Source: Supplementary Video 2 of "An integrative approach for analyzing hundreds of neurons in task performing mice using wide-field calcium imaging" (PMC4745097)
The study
The authors build a wide-field fluorescence microscope with a fast camera, plus analysis software, and record many neurons at once in the hippocampal CA1 region of awake, head-fixed mice during trace eye-blink conditioning (350 ms tone, 250 ms gap, 100 ms air puff to one eye).

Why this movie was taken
It is a magnified view, 201 x 201 pixels (about 264 µm across at 1.312 µm per pixel), of the centre of the full imaging field. Female C57BL/6 mice received AAV-synapsin-GCaMP6f in CA1; this calcium sensor is brighter when calcium rises. Single greyscale panel, seen through an implanted window with a 10X objective. Recording was at 20 Hz; the 301 frames would be about 15 s, probably one trial starting about 5 s before the tone, as stated for the full-field video. Trial labels, where shown: S = sound, D = delay, P = puff. No scale bar is described, and it is not stated whether the frames are motion-corrected.

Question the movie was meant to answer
What cellular detail can be seen at this magnification, and how does the brightness of individual cells behave over the recording, including around the trial stimuli?

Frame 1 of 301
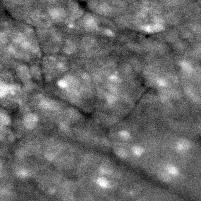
This is the CA1 field of the hippocampus in an awake mouse, where pyramidal neurons sit packed in a thin layer among sparser interneurons. The synapsin promoter drives GCaMP6f in neurons of both types, so brightness alone cannot tell them apart. When a CA1 neuron fires, voltage-gated channels admit calcium, which binds the sensor; in other work GCaMP6f brightens within tens of milliseconds and fades over several hundred, so a burst should appear as a quick rise and slower decline. Trace conditioning probes how this population bridges the gap between tone and air puff, an association known to need the hippocampus.

No stimulus label is showing, so the network is probably in its pre-tone baseline. Compact bright bodies about 15 µm across fit single somata near focus, while wider, hazier patches are probably deeper or overlapping neurons, because wide-field optics also collect out-of-focus light and diffuse neuropil signal. Dark branching channels, from a few to over 10 µm wide, are most likely blood vessels, whose haemoglobin absorbs light and which contain no sensor. A few somata far outshine their neighbours, but one frame cannot separate recent firing from high sensor expression, or from an overfilled, unhealthy cell; only changes over time can.

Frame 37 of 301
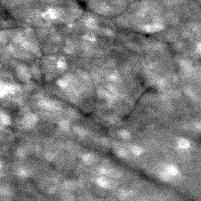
CA1 activates together with no stimulus label showing, so this looks like spontaneous network activity, and its strongest sign is field-wide. For roughly the first second the main changes are slow fades: several initially bright somata, including the compact one left of centre and two toward the right, lose contrast. Their early brightness was therefore probably, at least in part, calcium left from firing before the recording, not just high sensor expression.

A soma or tight cluster near the upper left and a source at the right edge then rise together from about frame 24 and peak near frame 28. Between frames 35 and 37 the diffuse signal between cells climbs by about a sixth within 100 ms, everywhere in the field. This probably pools calcium in axons, dendrites and out-of-focus neurons, though subtracting coarse brightness differences may make it look more even than it is. In striatum, such one-photon neuropil surges precede the somatic signal [PMC6338468].

A few somata already exceed the haze, including the right-hand one, the upper soma left of centre, an upper-centre cell and one at the left edge, while most bodies merely rise with it. Shared excitatory drive, perhaps from CA3, could recruit the group. A sharp-wave ripple or movement-related input is possible, but neither was recorded here.

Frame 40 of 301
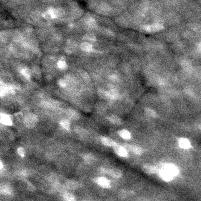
The spontaneous event now moves from the shared haze into single cells: over about 150 ms calcium climbs in a scattered subset of CA1 neurons, with no stimulus label showing. The somata beside the large oblique vessel and at the left edge brighten frame by frame, the pace expected if GCaMP6f is summing calcium from several spikes. Others emerge near the lower left and upper centre, so recruitment is staggered or becomes detectable at different times.

The haze peaked at frame 37 and is already falling, with a decay time near 0.2 s, while these somata still rise. Thin axons and dendrites can clear calcium faster than cell bodies, and somatic rises may lag behind synaptic and neurite calcium, so both signals could come from one brief population discharge.

The largest source expands from an off-centre core to well over 30 µm along its length, too wide for one typical pyramidal soma, so it is probably overlapping cells plus blur. Elongated signals beside it and along the vessel could be adjacent somata or dendrites.

Fine vessels show no common loss of definition, so a focus shift does not account for these progressive, selective rises.

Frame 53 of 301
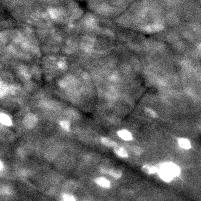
The spontaneous event is now splitting: many of the recruited CA1 neurons clear their calcium while a smaller group stays high, still with no stimulus label. Over about 0.65 s, several somata on the upper-left side of the vessel and a small one at lower left fade gradually, as expected for GCaMP6f after a burst ends. The pair along the vessel peaks within the first 0.2 s, then declines, slowly in its right-hand member. In contrast, the soma just above it brightens for about 0.35 s and then nearly holds, suggesting continued firing, though display saturation may hide a decline. The lobe beside the largest source peaks near frame 46 and has only begun to fall.

A dimmer soma nearby peaks around frame 43 and shows a faint thin process, probably a dendrite or axon, before both weaken, as expected after brief firing.

The shared haze drops to slightly below its level before the event by frame 53, while the strongest somata remain bright. The field-wide signal was therefore brief, and the sustained calcium belongs to a limited set of cells.

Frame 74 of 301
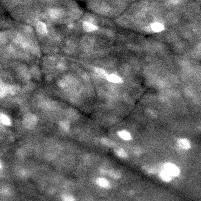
A second group of CA1 neurons switches on as the first group's calcium clears, so a different subset now dominates this spontaneous activity, with no stimulus label showing. For about 0.7 s the earlier recruits mainly fade, including the vessel-side pair and the lobe beside the largest source. Between frames 67 and 71, a central soma and one at upper right rise steeply, with a weaker rise at upper centre. By frame 74 that neuron is much brighter and one near the upper left has joined, within about 0.35 s overall. Spikes or bursts probably drive these fast rises; shared input could explain their near-synchrony, though chance overlap remains possible.

The central soma's elongated companion brightens slightly later, and a thin process extends about 40 µm beyond it on roughly the same line. This suggests a dendrite filling with calcium, although the companion could be a second soma.

The small vessels stay in place and defined as old cells dim and new ones appear, so a focus shift is unlikely. The largest source now shows two lobes, supporting overlapping cells.

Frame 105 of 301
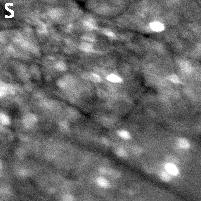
CA1 now enters the tone period, and a new set of neurons appears after a quiet decline. For about 1.3 s the upper-left and upper-centre neurons, the largest source and several lower somata gradually lose calcium, while the central and upper-right somata stay bright, through renewed firing or because display saturation hides their decay. The central soma's companion and thin process fade within about 0.5 s; a small dendrite could clear calcium sooner than its soma, but a separate cell is still possible.

Between frames 100 and 105, as the sound label appears, several somata emerge in the upper centre, two toward the right and another beside the central soma, offset from the old companion. One has a thin process about 25 µm long. Tone-driven firing could explain this within 0.25 s, but the fine vessel on the right blurs simultaneously. The tone may have triggered movement that shifted focus, revealing other cells; firing and movement may both contribute, and one trial cannot establish a tone response.

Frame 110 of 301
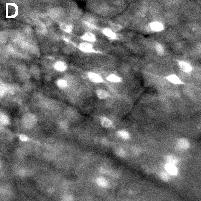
The newly recruited CA1 neurons keep loading with calcium as the tone gives way to the silent delay. Over 250 ms, somata in the upper centre, at the right and beside the central soma brighten almost every frame, while already active cells lower in the field hold steady or dim slightly. The fine right-hand vessel sharpens again within one frame yet the cells keep climbing, so I now weight firing above the focus shift. Because the rise began during the tone, it could be a tone or arousal response still summing on the sensor, not delay-specific activity.

Several dimmer somata show bright rims around darker centres, as expected for healthy cells whose nuclei exclude GCaMP. One upper-centre neuron extends processes from both ends, and a small lower-left soma has one thin process. Pyramidal dendrites should run mainly along the viewing axis, so these spindle-shaped cells are possibly horizontal interneurons of stratum oriens, though shape alone cannot prove it.

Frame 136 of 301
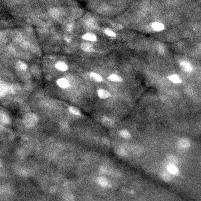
The CA1 population changes membership again around the air puff: neurons recruited near the tone clear their calcium while others load in sequence. The ring-like soma just below the central pair is not one of the puff cells, because its rise began near the end of the tone; it is bright before the puff label appears at frame 113 and peaks within the next few frames. A left-hand soma and one beside the oblique vessel start only at about frames 117 to 120, some 0.2 to 0.35 s after puff onset, and are strong by frames 123 to 127. The left one then fades, as expected after a brief burst, while the vessel-side soma declines less.

These two later cells fit puff, blink or movement input, though the staggered onsets could also reflect an internal firing sequence, which one trial cannot test. Fine structure blurs around frames 113 to 116, so the puff may have moved the tissue, but it is sharp again at frame 136 while the new cells remain visible.

The shared haze hardly changes throughout, unlike in the pre-tone event, so this recruitment adds individual cells without a field-wide surge. The spindle-shaped neuron's processes dim along with its soma, and the small lower-left cell largely fades, so their activity was transient.

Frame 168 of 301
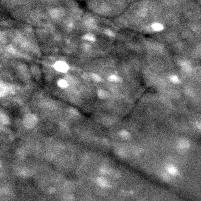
After the puff, the CA1 population is mostly winding down. Over 1.6 s the tone- and puff-period neurons lose calcium together: the vessel-side soma and the ring-like cell fade almost steadily, and the left-hand soma nearly disappears. Spiking has probably dropped, leaving pumps and exchangers to clear calcium. The decline outlasts a typical single-spike GCaMP6f transient, so large loads, occasional spikes or calcium buffering by the sensor may prolong it. The long-bright central and upper cells also fade, suggesting that clipping had hidden part of their signal.

One neuron reverses this trend. The upper soma of the bright pair left of centre dims slightly until about frame 147, then climbs between frames 152 and 163 and stays high, while its lower partner dims. Its clipped area grows because the signal strengthens, not because the cell swells. A faint process then appears on the side facing the central pair, probably a calcium-loaded neurite. A soma at the right edge also emerges. These late cells look spontaneous, though a delayed puff or movement response remains possible.

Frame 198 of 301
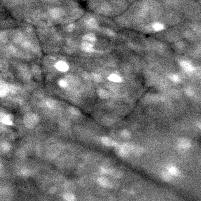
CA1 fires a new, tightly grouped burst after more than a second of quiet, about 4 s after the puff and with no stimulus label showing. Until frame 193 most neurons go on slowly clearing calcium; the upper soma of the bright pair stays high but eases slightly, and its neurite fades. Then, within 0.25 s, scattered neurons load together: the central soma, two neighbouring sources at upper right and left edge of the field, an upper-centre soma with a short thin process, and a chain of signals beside the oblique vessel.

Such near-synchrony suggests shared excitatory drive, much like the pre-tone event. In other work sharp-wave ripples recruit CA1 cells this fast, but none was recorded here, and movement remains possible. The central soma's return shows it can be recruited repeatedly, so its brightness is not just fixed expression. Fine vessels were already sharp at frame 193 and stay so, while many somata do not brighten, making a focus shift unlikely. The vessel-side chain could be overlapping cells or a soma with its neurite.

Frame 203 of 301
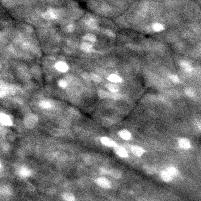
The burst is spreading into a second set of CA1 neurons, so what looked like one tight volley is a staggered recruitment lasting about half a second. The diffuse signal between cells also rises by about a tenth, peaking at frames 199 to 200, so a field-wide surge joins the volley, as it did before the tone, though here the first somata led it. Over 250 ms, calcium climbs almost every frame in the vessel-side group, the right-hand soma, the lower-left soma and the largest source, whose second lobe fills by frame 200. The two sources near the right edge recruited just before are already dimming, and the round soma at the left barely changes.

The vessel-side chain resolves into three bodies that brighten in turn, the rightmost last, with a separate soma above them. That favours neighbouring somata over the single soma and neurite I allowed earlier.

Several of these cells occupy the same places as those in the first pre-tone event: the vessel pair, the soma above it, the right-hand soma and the largest source. Others, such as the central soma, did not join that event. Part of an ensemble may have reactivated, through common input or recurrent connections upstream in CA3, but the overlap is only slightly more than chance would give among these cells, and movement drive remains possible.

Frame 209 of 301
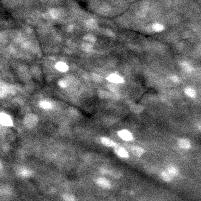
The staggered burst is now handing over: its early recruits are clearing calcium while a few neurons keep loading. Over 0.3 s the right-hand soma, the rightmost vessel-side body, the lower-left soma and the largest source fade nearly together, consistent with GCaMP6f decay after brief firing. The largest source's lobes separate again as its clipped core shrinks. The soma above the vessel pair and the central soma instead strengthen, probably through further spikes, while clipping may hide changes in the pair itself.

A right-edge neuron climbs from faint to bright by frame 207 and holds, the steep rise expected from a late burst. From about frame 204 a dim, rounded body nearly 20 µm wide brightens frame by frame over a fine capillary, probably a weakly active soma overlapping it in depth. Its steady climb suits accumulating calcium, and the capillary's upper stretch stays sharp while its middle is masked, so focus alone cannot explain this. Gaps between passing red cells could also lighten a capillary, so some earlier vessel "blurring" may not have been focus movement.

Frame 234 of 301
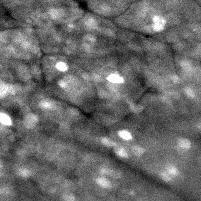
The second spontaneous burst is ending: over 1.25 s most recruited CA1 neurons clear their calcium, while a few late cells fire. The vessel-side pair, the neuron near the right edge and the lower-left soma fade steadily. The central soma and the soma above the vessel pair stay bright, through continued spiking or clipping that hides decay.

Next to the upper-right soma, a second body lights up between frames 209 and 217 and stays bright, most likely a neighbouring neuron recruited late, since a single soma would not enlarge this fast.

The dim body by the capillary brightens by frames 213 to 217, then fades over about 0.9 s, and a short process extends from it. This supports a briefly active neuron; its outline is wedge-shaped, not rounded as I said, perhaps because the capillary shadows part of it.

A thin process about 45 µm long, running from the central soma toward the upper soma of the left pair, stands out at frames 213 to 217 and is gone by 226, as expected for a slender neurite that clears calcium before its soma. It could belong to either cell.

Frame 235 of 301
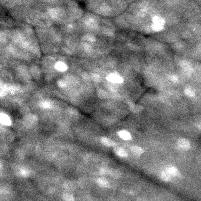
CA1's third spontaneous volley begins within this single 50 ms step, about 2 s after the second began and with no stimulus label showing. The diffuse signal between cells jumps by about a fifth, in every part of the field, the largest change in one frame so far. It probably pools calcium entering many axons, dendrites and out-of-focus neurons at once. It is weakest over the dark vessels, as fluorescence from surrounding tissue should be, but subtraction of coarse brightness differences may exaggerate its evenness. A light-source change cannot be excluded from one step.

Several somata rise further than the haze: the lower-left soma, a lobe of the largest source, the rightmost vessel-side body, two small somata near the right edge and one beside the central soma. These have probably begun to fire, while many other bodies only brighten with their surroundings. Synchrony this tight suggests shared input; a sharp-wave ripple is one candidate, but no field potential was recorded.

Cells and vessels also shift by about half a micrometre, no more than their usual jitter between frames, so movement does not account for the surge. The brightest somata stay clipped, so any added calcium in them is hidden.

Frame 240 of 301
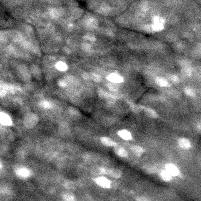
CA1's third spontaneous volley now passes from the field-wide surge into individual neurons, and somatic calcium again rises in sequence. Over 250 ms the haze falls back by more than half, too gradual for a switch in lighting and close to the fast decay seen after the pre-tone surge. Meanwhile the lobes of the largest source and the right-hand soma climb steeply within two frames, the lower-left and lower-centre somata follow, and by frames 239 to 240 a compact neuron stands out right of the branching capillary. Because the largest source and the right-hand and lower-left somata also joined the last burst, shared input probably re-engages part of that ensemble.

The vessel-side pair also brightens, its left member most, peaking near frame 237. The right-edge somata and the rightmost vessel-side body decline more slowly than the haze and stay above their starting level, which fits firing.

Beside the wedge-shaped cell, an elongated signal about 25 µm long emerges from about frame 238. A soma at this place fired in the first pre-tone event while the wedge-shaped cell's position stayed dark, so a separate, neighbouring neuron is likelier than a neurite of the wedge-shaped cell.

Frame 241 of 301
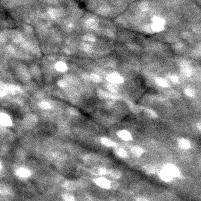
CA1's third volley gets a second field-wide surge, 0.3 s after the first: within 50 ms the diffuse signal between cells jumps again, by about a sixth, in every part of the field. In other work sharp-wave ripples can come in doublets or longer chains [PMC9640570], and two closely spaced bouts of shared input would fit, but no ripple was recorded and arousal or movement-related input is possible.

Several cells rise beyond the haze: the extension beside the largest source, the rightmost vessel-side body, a soma near the right edge, the compact neuron's smaller neighbour and the body beside the central soma. The largest source's two lobes merge into one clipped area. The compact neuron also gains signal, but no more than its surroundings, and clipping limits what can be read from it.

The tissue shifts by little more than half a micrometre, no more than in many other frames, so it is a poor explanation for a rise shared by the whole field.

A thin, curved process now joins the wedge-shaped cell's side to the elongated signal. It could be a dendrite of either neuron, crossing or touching the other in projection.

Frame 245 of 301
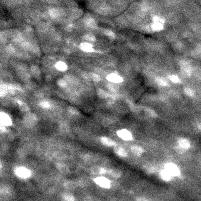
CA1's third volley passes to new members: over 200 ms, an upper-centre neuron loads calcium while the field-wide surge decays and several earlier recruits dim. This lower cell of a stacked pair strengthens from frame 242 to 245 while its upper partner barely changes, so a few spikes or a burst probably drive it. By frame 243 a thin process about 15 µm long is visible on its right, probably a neurite filling along with the soma. A slender neighbour above and to the right brightens by frame 245.

Right of the branching capillary, the compact neuron fades while its smaller neighbour stays bright and is rising again by frame 245 as the haze falls, so that neighbour is probably still firing. The right-edge somata and rightmost vessel-side body instead fall back along with the haze, consistent with only brief activity and a large shared component.

The link between the wedge-shaped cell and the elongated signal dims with both, as it would for neurites clearing calcium, so it does not settle whose process it is. Vessels stay defined, so focus cannot readily explain the upper-centre cell's progressive, selective rise.

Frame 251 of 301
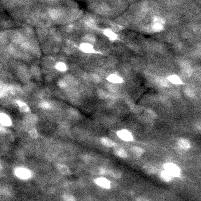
CA1's third volley moves on to late recruits, and at least two of its active neurons are spindle-shaped. The slender cell I noted at upper centre loads calcium almost every frame until about frame 248, then clips, as expected for GCaMP6f summing a spike burst. Its lower-left neighbour stays bright and, by frames 247 to 248, shows a second thin process opposite the first; by frame 251 the slender cell also has processes at both ends.

These in-plane, roughly parallel processes again suggest horizontal stratum oriens interneurons. In other work O-LM cells there are driven by local pyramidal axons and give feedback inhibition [PMC4179767], so late feedback is possible here. Against a fixed feedback role, the lower-left cell was among the first to rise in the second volley, and both cells fired near the tone. Direct input, arousal or movement could also drive them, and oblique pyramidal dendrites remain an alternative.

Right of the branching capillary, the cell farther from it brightens and develops a pointed end, while an elongated left-hand soma climbs steadily and is strong by frames 249 to 251. The right-hand soma and the link beside the wedge-shaped cell fade. Focus cannot easily explain these selective, staggered rises.

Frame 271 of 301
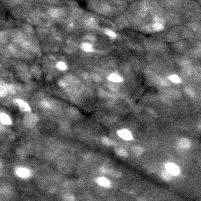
CA1's third volley ends over this second, with most recruits clearing calcium and no comparable new group firing. The two upper-centre spindle-shaped neurons fade steadily, so their spiking probably fell off after a brief burst. Their thin processes weaken first: the lower cell's left process is barely visible by frame 258, while its right one lingers to about frame 268. Slender neurites have more membrane per volume, so pumps can empty them sooner, though unequal depth could also explain the order. The right-hand cell near the branching capillary likewise loses its pointed end. The largest source's lower-left lobe drops below clipping while its partner stays bright, further evidence for two cells.

The elongated left-hand soma goes against the trend, strengthening by about frame 258 and then staying near its peak for several frames, probably through continued spikes. The diffuse signal settles slightly below its level before the volley and no field-wide surge recurs. Cells keep their places within the usual small jitter, so the fading reflects falling calcium and not movement.

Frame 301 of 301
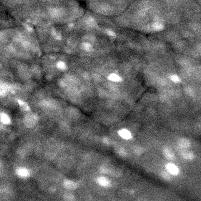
CA1 ends the recording with a single late neuron and then a small, scattered burst, while most third-volley recruits keep clearing calcium. The late neuron, just below the right-hand soma, appears within 0.25 s, peaks around frame 280 and fades over the next second, the quick rise and slower decline expected of GCaMP6f after a brief spike burst. The branching capillary sharpens at about the same time but stays defined as this cell fades, so firing explains it better than focus.

A patch near the upper left brightens by frame 291. By frame 296, three separated somata join it: one above the largest source, one at lower centre and one at upper left. All weaken by frame 301. The haze rises only slightly, so this burst lacks the large field-wide surge of the earlier volleys. Its members had mixed histories: the cell above the largest source was active from the tone into the delay, the lower-centre one rose in the third volley, and the upper-left soma was quiet before. Shared input may have engaged a different mixture of cells, though coincidence is possible.

The spindle-shaped cells and elongated left-hand soma fade, marking their earlier signals as transient. The soma above the vessel pair stays clipped, so sustained firing and high expression remain indistinguishable there.

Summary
CA1 neurons signal with spikes that admit calcium; GCaMP6f reports each burst as a quick rise and slower fade, while pumps and exchangers clear the load. Over 15 s, small, changing subsets of cells took turns being active. Before the tone, one group brightened at about 1.2–2.0 s and another at 3.3–3.65 s. New cells appeared during the tone (about 5.1–5.3 s), kept rising into the delay, and two more followed the air puff (about 5.8–6.3 s). Most then cleared calcium over the next few seconds. Two staggered, unlabelled volleys began near 9.7 and 11.7 s and shared some members, including the largest source and the right-hand soma. The first pre-tone group and both volleys came with abrupt rises of the diffuse signal across the whole field (near 1.8, 9.85, 11.7 and 12.0 s), up to a fifth within 50 ms and fading over a few tenths of a second. The tone and puff cells had no such surge. A small, scattered burst came near 14.75 s. Shared excitatory input, perhaps from CA3, probably recruits the volleys. Arousal or movement-related input could also drive them, but small tissue shifts cannot explain the surges.

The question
The movie partly answers the question. Cellular detail is clear: separate somata, some with dark centres suggesting nuclei that exclude the sensor (frame 110), occasional thin processes (frames 105, 217, 240–251), capillaries, and sources that separate into neighbouring cells (frames 203–209). Individual brightness is dynamic and asynchronous: cells rise over 50–250 ms, fade over about a second or longer, and some return (frames 37–53, 193–209, 235–271). Part of each rise in a volley is shared haze and not the cell's own signal. Activity changes around tone and puff (frames 101–136), where brief blurring suggests some movement, and comparable or larger volleys occur without stimuli, so one trial cannot establish stimulus responses. Clipping hides the time course of the brightest cells.

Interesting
First, field-wide surges accompanied the unlabelled volleys, and two came 0.3 s apart (frames 235 and 241). They could be pooled neuropil and out-of-focus calcium during sharp-wave ripples. I am confident of the surges and their timing, but not of their cause; processing that evens out coarse brightness hides where they arise. Raw frames, simultaneous field recording and running records would test it. The second and third volleys shared more cells than shuffled labels predict; overlap with the pre-tone event is weaker. Co-activity tests over many trials would show whether an ensemble reactivates.

Second, two upper-centre cells with in-plane processes at both ends rose late in the third volley (frames 242–251). They could be stratum oriens interneurons giving feedback inhibition, but the lower one was among the first active in the second volley and both fired near the tone. I have low confidence in their identity and in a feedback role. Sensor expression restricted to interneurons, post hoc somatostatin staining, or silencing of local pyramidal cells would help.

Third, the central soma and the one above the vessel pair stayed bright for long periods. This could mean sustained firing, high expression or unhealthy calcium handling. The persistence is clear, but the cause is not; both dimmed before returning near 9.7–10 s, which favours some firing. Unclipped raw traces, cell-attached recording and a check for nuclear GCaMP filling could separate these.

